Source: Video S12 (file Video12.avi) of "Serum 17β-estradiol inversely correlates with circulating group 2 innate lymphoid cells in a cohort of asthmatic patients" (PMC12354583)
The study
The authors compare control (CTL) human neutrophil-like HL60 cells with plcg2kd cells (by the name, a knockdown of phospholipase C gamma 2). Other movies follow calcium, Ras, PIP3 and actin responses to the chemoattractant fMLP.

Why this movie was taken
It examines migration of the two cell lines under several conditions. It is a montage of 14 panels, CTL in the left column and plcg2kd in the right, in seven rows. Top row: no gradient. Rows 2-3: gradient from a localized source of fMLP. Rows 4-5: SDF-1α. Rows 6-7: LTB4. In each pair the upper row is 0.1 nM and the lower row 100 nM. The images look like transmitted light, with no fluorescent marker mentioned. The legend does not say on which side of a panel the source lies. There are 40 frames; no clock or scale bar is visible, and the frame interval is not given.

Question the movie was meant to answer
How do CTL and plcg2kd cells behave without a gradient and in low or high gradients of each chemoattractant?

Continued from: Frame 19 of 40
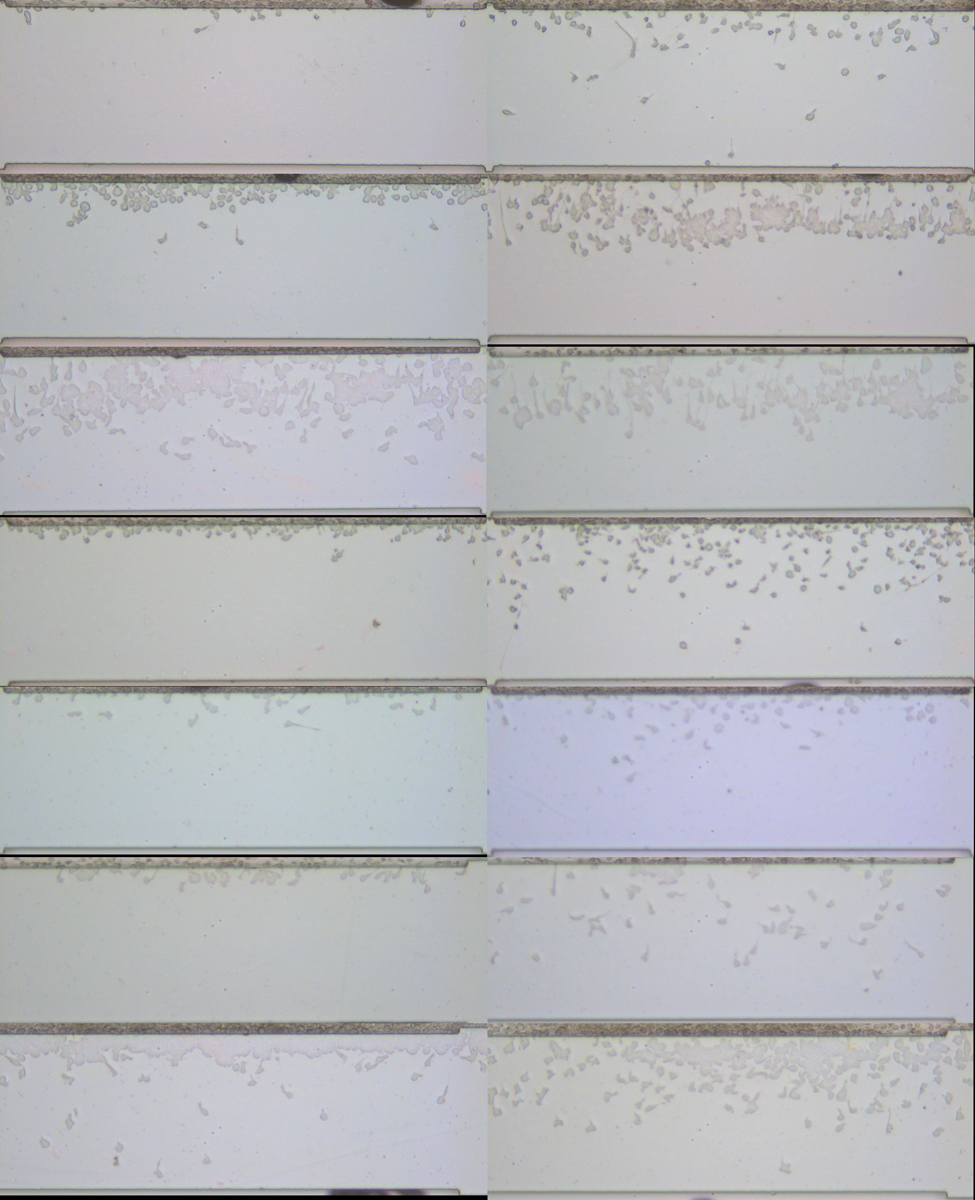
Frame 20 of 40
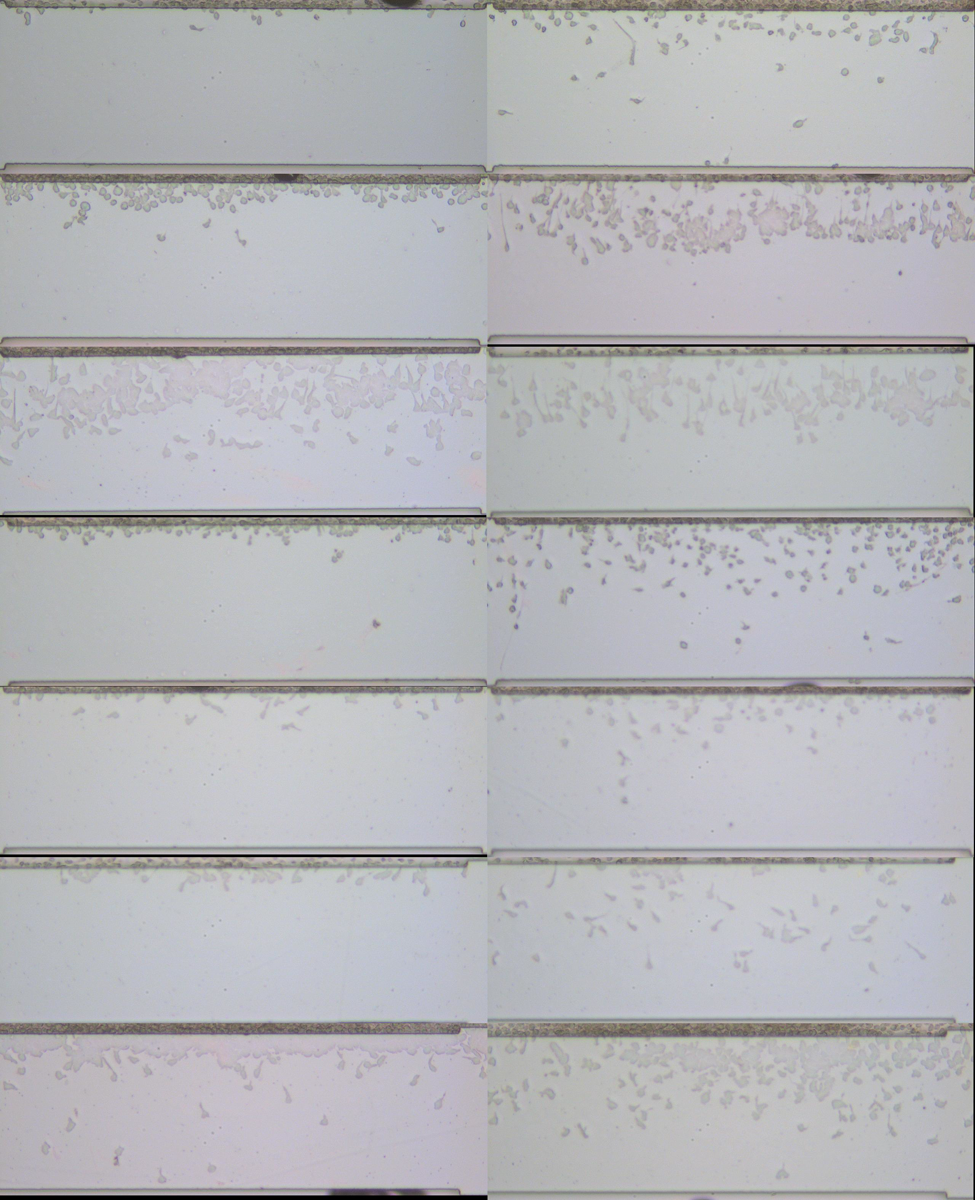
Rear retraction, rather than forward travel, is the clearest change. In 100 nM SDF-1α, the sideways-stretched CTL cell pulls most of its long tail in within one interval while its cell body stays almost in place. Its rear adhesions probably let go and myosin contraction drew the tail in, but without matching advance at the front. Slow rear release therefore cannot fully explain why these CTL cells gain so little ground.

In the same stimulus, the farthest polarized plcg2kd cell advances by about one to two cell lengths with two others strung out behind it, so the sideways steps I noted were at least partly temporary corrections. Following a shared path or secreted attractant is possible, but three cells could line up by chance.

With no gradient, the leading tailed plcg2kd cell reaches the far edge after crawling most of the way across, while others shift mainly sideways or slightly outward. PLCγ2-deficient cells can thus cross the floor unguided. CTL cells in 0.1 nM fMLP and LTB4 still barely advance.

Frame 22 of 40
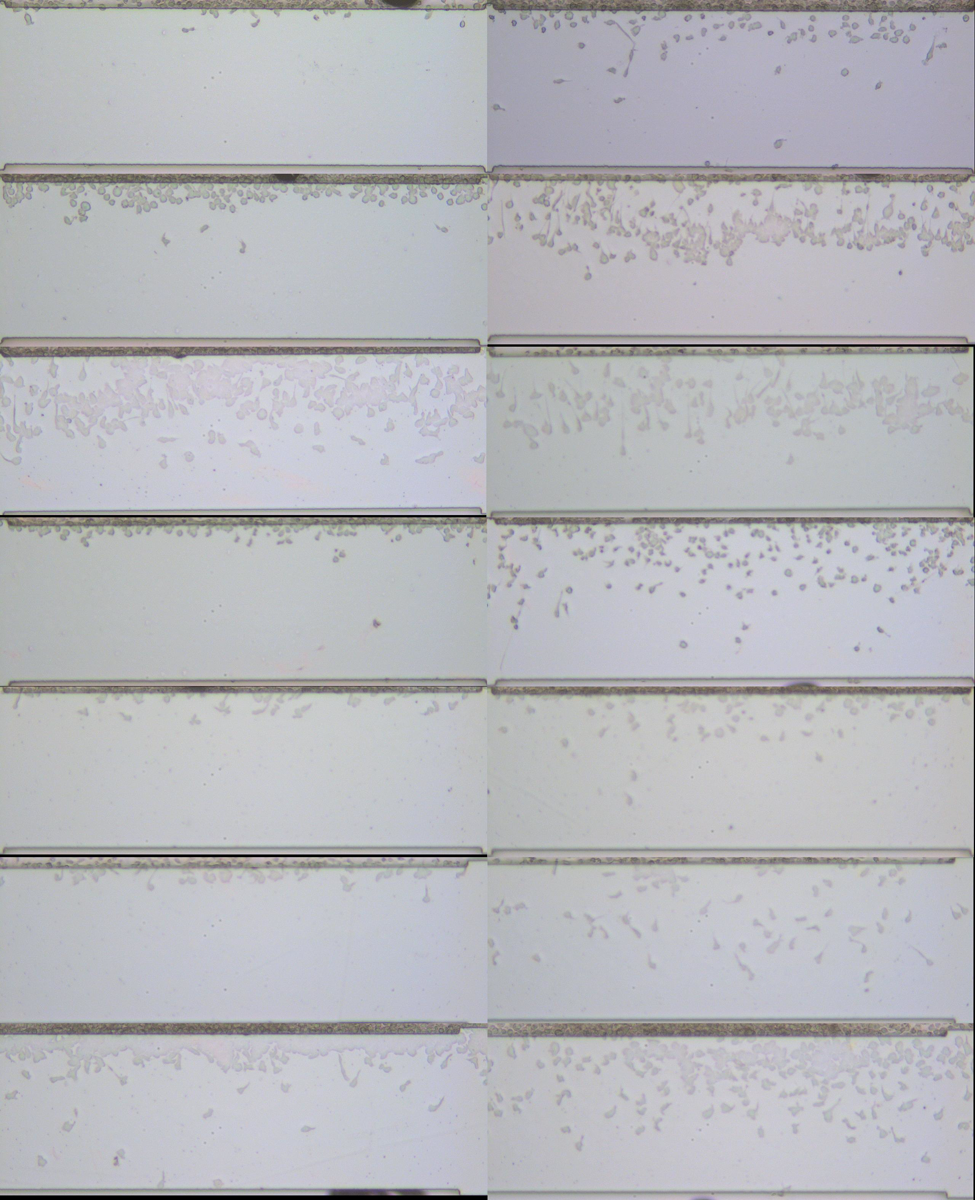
Both lines keep their cytoskeletons active, but in CTL cells the stimulus decides whether activity becomes travel. In 100 nM LTB4, the leading CTL cell reaches the far edge with its tail behind it and a second closes on the same edge, so CTL cells can cross the whole floor when the cue is strong. In 100 nM SDF-1α, by contrast, a CTL leader slides sideways and slightly back toward the band, while others reshape in place. Their fronts form there without holding an outward heading. Among the plcg2kd cells strung out in that stimulus, the leader stalls and a follower closes in.

In 0.1 nM fMLP, plcg2kd rafts creep farther out and shed more elongated single cells, with one leader about a cell length ahead of the sheet. That loosening suggests each cell pulls with its own front and is only loosely tied to neighbours.

Without a gradient, one tailed plcg2kd cell moves outward and sideways by about two cell lengths, so wandering alone can match a leader's step. In 0.1 nM LTB4, a tailed CTL cell protrudes slightly farther from the edge, so CTL cells are slow there rather than wholly unresponsive.

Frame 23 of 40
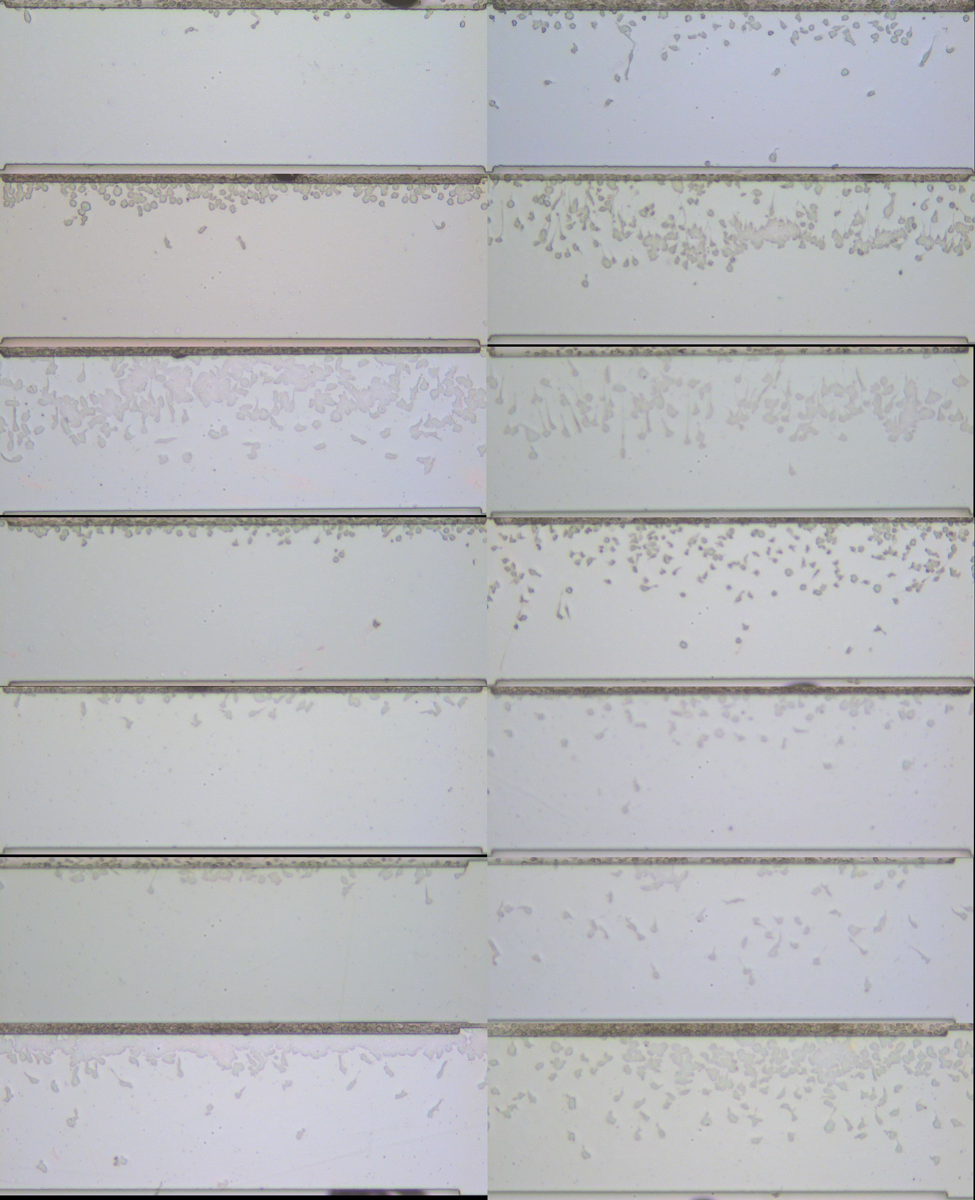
CTL cells in weak LTB4 are now leaving the band, but with difficulty at the rear. In 0.1 nM, a second CTL cell pushes its body outward by about half a cell length while a thin tail still reaches back to the band, and the one that emerged earlier barely advances. Their fronts can therefore protrude outward; persistent rear adhesion probably adds to their delay, though so few cells cannot separate that from weak sensing.

In 100 nM LTB4, CTL cells continue to peel from the sheet edge as elongated, tailed singles. In 100 nM SDF-1α, CTL cells again turn and reshape almost in place.

In 100 nM fMLP, plcg2kd cells extend side-by-side tails toward the band while the fringe gains only slightly, so slow rear release is not confined to CTL cells. With no gradient, one plcg2kd cell moves outward by about a cell length and another shortens its long tail, so unguided plcg2kd cells can both advance and retract.

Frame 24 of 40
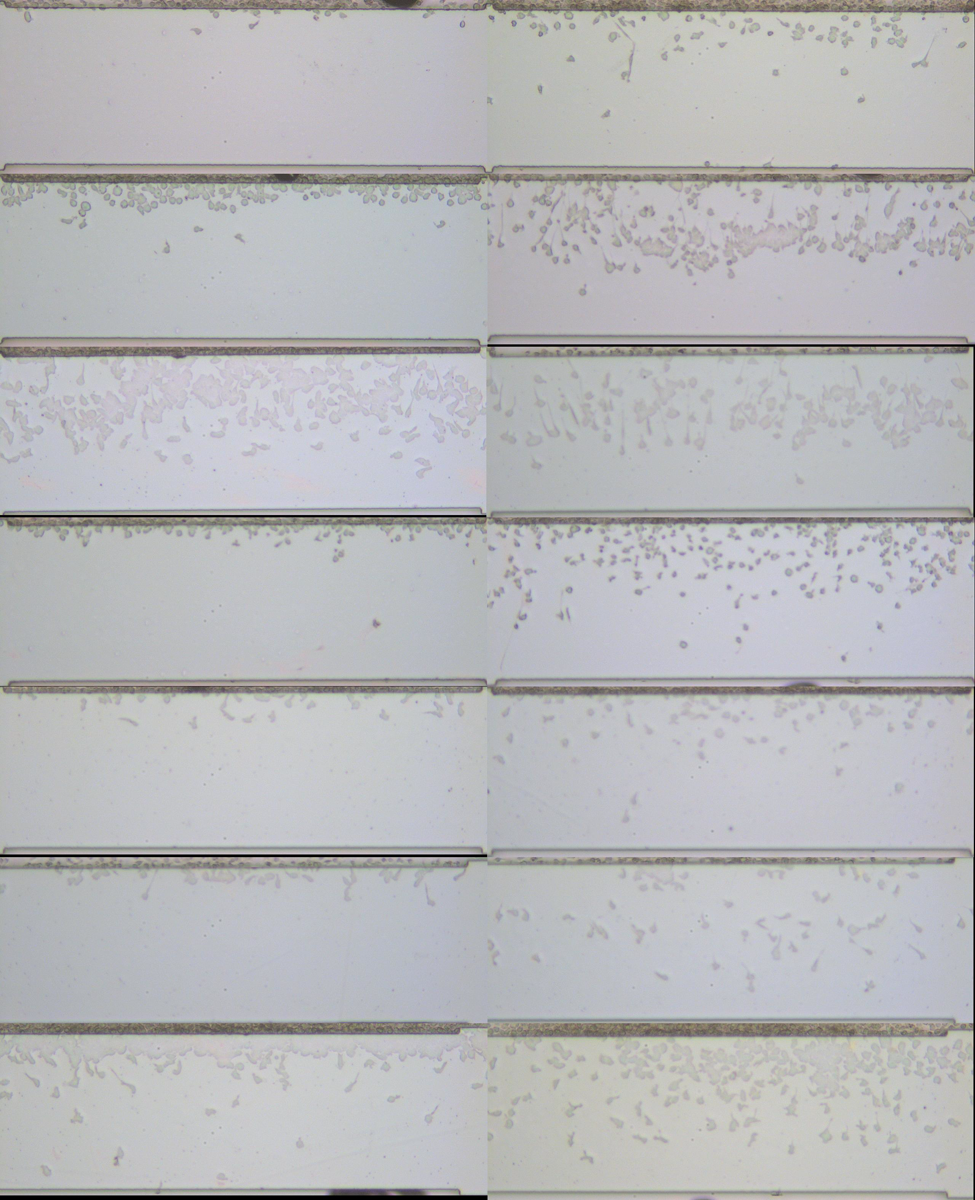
Control cells in weak LTB4 continue to leave the band slowly. In 0.1 nM, the second emerging CTL cell pushes its body out about another half cell length while its thin tail lengthens toward the band. A third cell protrudes elsewhere along the edge, and the first barely advances. These fronts probably push outward faster than rear adhesions release, so CTL cells look sluggish rather than blind to the signal.

In 100 nM SDF-1α, CTL cells now show mixed headings: one compact leader stretches sideways almost in place, but two cells nearer the band step outward by up to a cell length. Holding a heading is therefore inconsistent here, not absent. A plcg2kd cell there appears to advance further.

With no gradient, several scattered plcg2kd cells shift outward by roughly half to one cell length. This shared drift cannot come from an imposed gradient; basal motility, spreading away from the crowded band or slow flow could explain it. It again cautions against reading outward travel alone as chemotaxis.

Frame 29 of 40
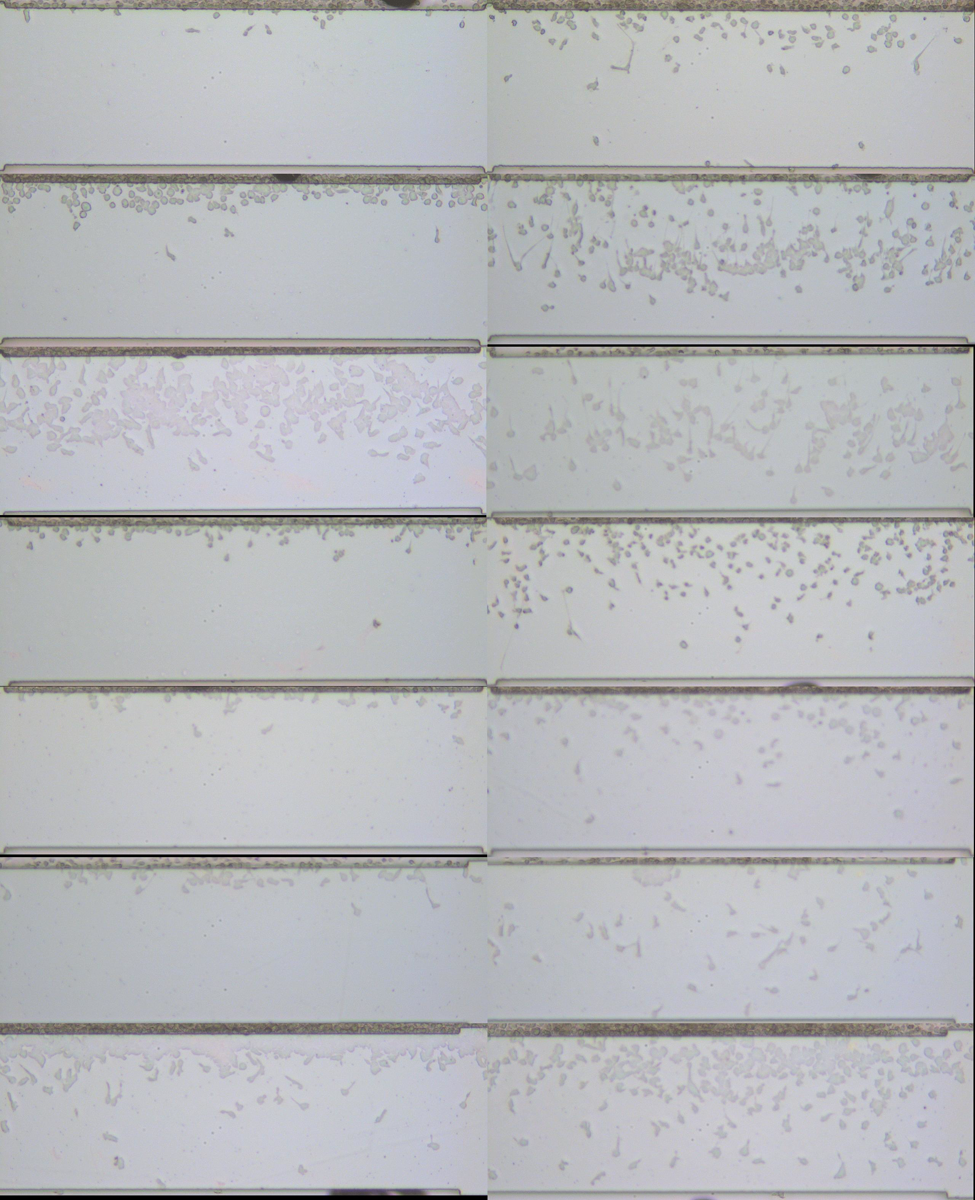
Rear release and steering now separate cells that advance from cells that merely protrude. In 0.1 nM LTB4, one CTL cell frees its tail and moves about a cell length outward, but another long-tailed cell stays tethered and a third is drawn back to the band. My earlier delayed-rear reading was therefore incomplete: some outward fronts also fail to persist. Meanwhile, plcg2kd leaders there have nearly crossed the floor.

In 100 nM fMLP, the plcg2kd fringe disperses outward, its first leader passes over the far edge, and most of its side-by-side tails are gone, suggesting that rear adhesions released. In 0.1 nM fMLP, the plcg2kd rafts loosen into irregular chains and single cells while creeping forward. In 100 nM SDF-1α, one CTL leader returns toward the band, two edge outward by about a cell length, and a newcomer moves out beyond them, whereas a plcg2kd leader gains about two cell lengths.

Without a gradient, scattered plcg2kd cells travel outward by several cell lengths, but round ones between them stay fixed and others move sideways. That weakens uniform flow as the explanation and favours wandering.

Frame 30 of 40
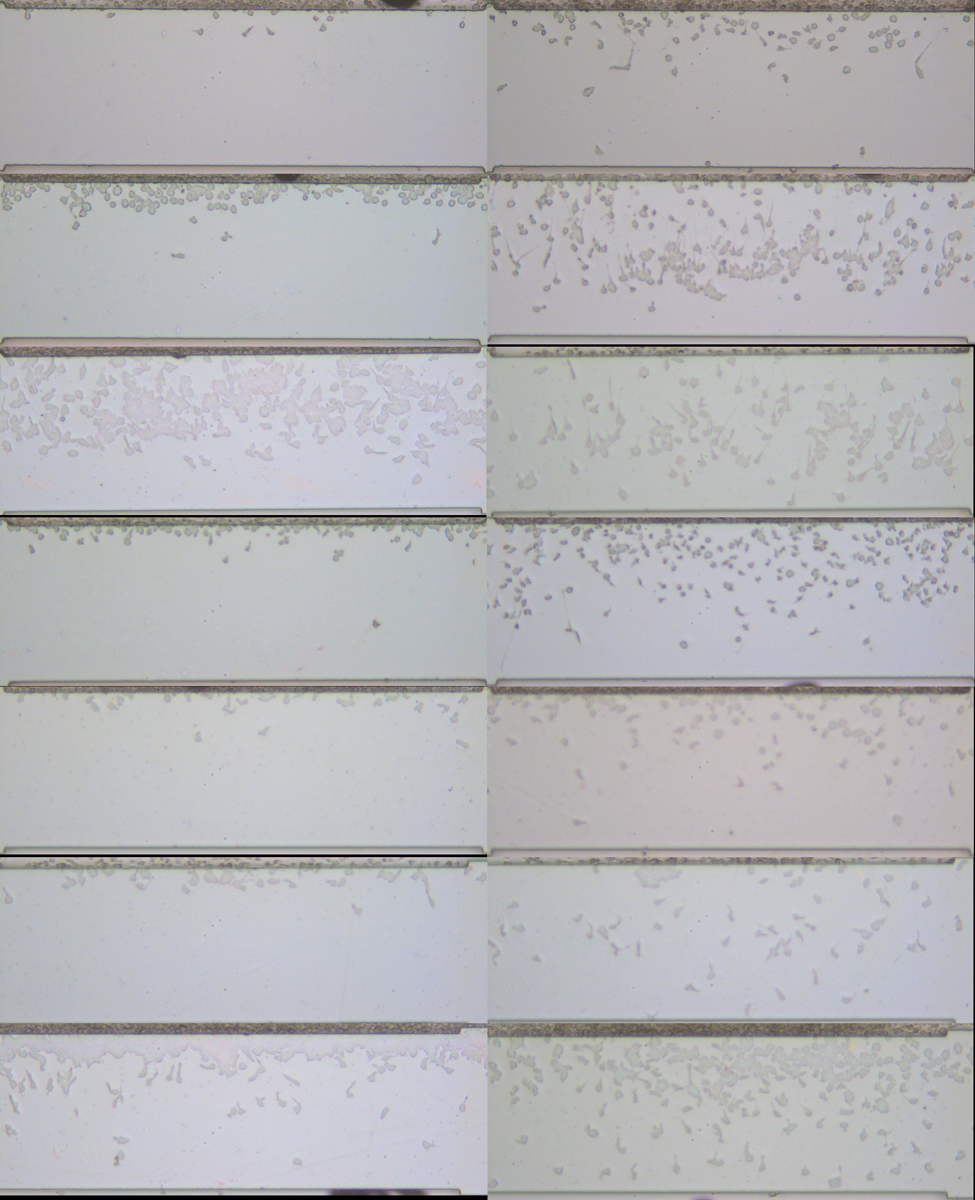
Polarity in control cells under weak LTB4 is proving unstable. In 0.1 nM, the long-tailed CTL cell keeps its far tip in place while its bulk shifts back toward the band, so the rounded outward end becomes a narrow point. Its outward front probably lost actin drive while the still-attached end took over, a partial reversal that slow rear release alone would not produce, although a neighbour at the band may overlap it. The CTL cell that freed its tail has now paused. In the same stimulus, the foremost plcg2kd cell spreads onto the far edge, so loss of PLCγ2 permits a complete crossing in this weak cue.

In 100 nM SDF-1α, one CTL leader edges outward by about half a cell length while the other holds. In 100 nM LTB4, elongated CTL cells keep pulling out of the sheet edge.

In 100 nM fMLP, plcg2kd leaders creep outward as their clusters loosen further, and in 100 nM SDF-1α the farthest steps sideways.

With no gradient, several distant plcg2kd cells again move outward by up to a cell length, so basal motility or weak flow still contributes.

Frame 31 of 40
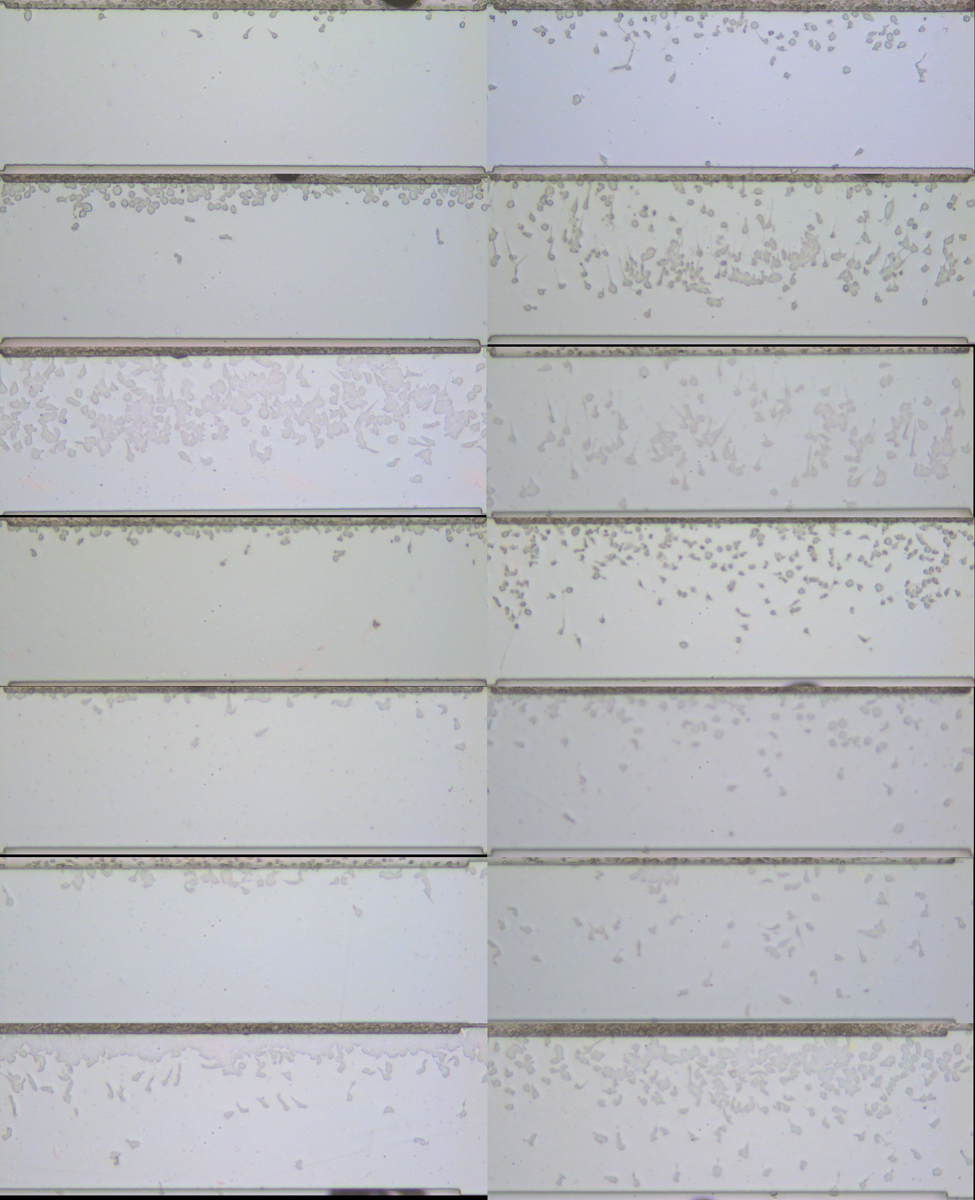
In weak fMLP, plcg2kd cells keep turning loose rafts into independently crawling cells. A small cluster at the front of one 0.1 nM raft now sits slightly ahead of it with open floor between, and several single leaders gain up to a cell length while another steps sideways. Most bodies lie outward with tails toward the band, so their fronts share a heading and intercellular adhesion probably yields to each cell's own traction. CTL cells there hardly move.

In 0.1 nM LTB4, the long-tailed CTL cell shortens back near the band. This completes the reversal I suspected and suggests the far tip let go; the freed CTL cell stays paused. In 100 nM SDF-1α, CTL leaders shift by less than a cell length, while distant plcg2kd cells inch outward.

With no gradient, a long-tailed plcg2kd cell contracts toward its outward end and the most distant one nears the far edge, so unguided cells still complete crawling cycles.

